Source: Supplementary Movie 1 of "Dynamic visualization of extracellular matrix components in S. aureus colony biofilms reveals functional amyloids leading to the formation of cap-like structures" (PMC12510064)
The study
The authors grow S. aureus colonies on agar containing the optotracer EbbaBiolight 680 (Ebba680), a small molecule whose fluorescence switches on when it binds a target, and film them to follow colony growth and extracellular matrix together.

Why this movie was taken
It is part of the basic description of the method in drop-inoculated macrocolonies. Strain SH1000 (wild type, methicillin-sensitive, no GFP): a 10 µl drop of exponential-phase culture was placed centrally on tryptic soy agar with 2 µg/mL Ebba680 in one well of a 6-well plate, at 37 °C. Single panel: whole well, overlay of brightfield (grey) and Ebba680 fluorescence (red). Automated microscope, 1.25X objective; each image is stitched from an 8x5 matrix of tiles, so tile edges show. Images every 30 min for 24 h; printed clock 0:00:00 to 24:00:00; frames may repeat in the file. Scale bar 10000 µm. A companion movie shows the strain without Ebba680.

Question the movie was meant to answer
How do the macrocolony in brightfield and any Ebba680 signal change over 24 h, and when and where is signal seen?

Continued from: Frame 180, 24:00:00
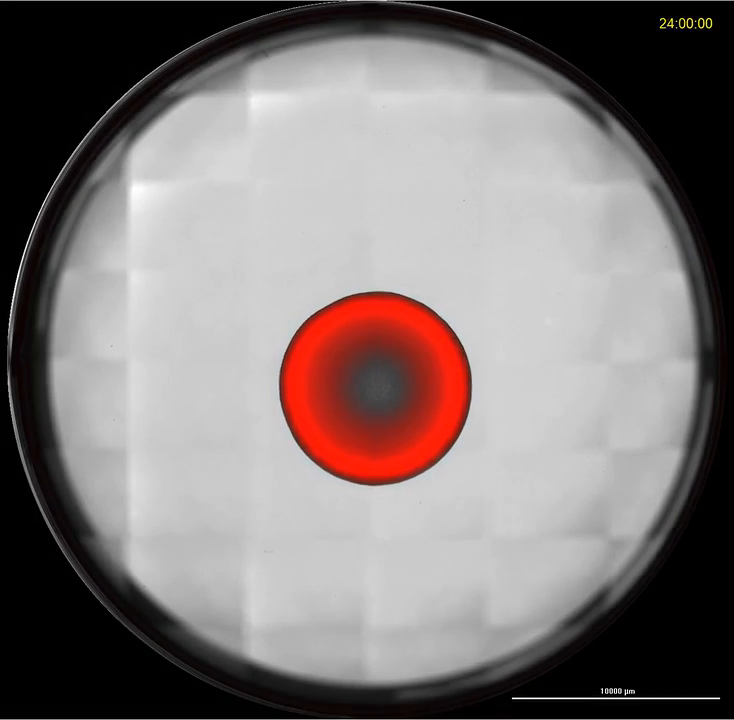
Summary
S. aureus* cells deposited in a drop built a dense macrocolony, mostly within the drop's footprint, and then showed something Ebba680 lights up, from the rim inward. The founding film, about 8 mm across at 0 h, changed little for half an hour. Its light loss then roughly doubled every half hour until 2:30, as expected for rapid division, and rose proportionally less afterwards as cells stacked; a denser rim emerged by 2:30–4:00. Ebba680 signal first became visible at 5:30 as a broken arc on that rim and was a complete ring by 6:30. It reached nearly 2 mm inward by 8:30 and about 2.6 mm by 11:30, then crept on ever more slowly: the core without visible signal shrank from about 3.4 mm at 11:30 to 2.6 mm at 17:30 and 2 mm at 24:00. Meanwhile marginal cells pushed outward at a steady 0.03 mm per hour, bringing the colony to about 9.3 mm. Dense growth preceded visible binding, and signal was strongest in the optically dense outer zone, while the paler centre stayed without visible signal.

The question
The movie answers when and where signal is visible, but what it means only partly. In brightfield, the colony darkens most in the first hours (0:00 versus 5:30), then widens until each rim lies about 0.6 mm beyond the footprint by 24:00. Ebba680 signal is not seen at 0:00 and 5:00, is first visible at 5:30, and forms a broad ring by 14:30 that persists at 20:00 and 24:00, with a dim outermost margin. The overlay seems to show tracer only where it outshines the brightfield image, so weak signal in the bright agar, the early lawn or the pale core would be hidden: onset may be earlier than 5:30, and the dark agar is not evidence that no tracer is bound there. Late gain in the outer band is hidden by the display ceiling from about 16:00. The tracer-free companion shows no comparable signal, only a faint trace near the rim by 24 h, which makes autofluorescence an unlikely source of the ring if display settings match. The target is not identified; Ebba680 is reported to light up on the cell wall (PMC12494981), so matrix and cells remain candidates.

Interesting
First, the visible front keeps to places where the colony has reached about the same optical density, from 5:30 to 24:00. Signal may need a certain depth or crowding of cells, or the overlay may simply reveal tracer where the brightfield image is dark enough. I am confident in the match and not in its cause. Viewing the fluorescence channel alone, measuring thickness by confocal sectioning, and adding fresh tracer on top at 24 h would separate these.

Second, a thin dim margin persists while strong signal extends into ground gained since inoculation. Young edge cells may acquire target as they crowd and age, or labelled biomass may be pushed outward. I am moderately confident in the pattern and less so in its cause; pulse-labelling the founding cells and tracking them would help.

Third, in the companion movie of the agr mutant SH1001 with tracer, the ring appears about half an hour later and stays much dimmer, although its outer zone is at least as dark in brightfield. If display settings match, biomass alone does not set the signal, and part of it probably depends on agr-controlled products. Single colonies are compared, so replicates at fixed settings and an agr-complemented strain would test this.

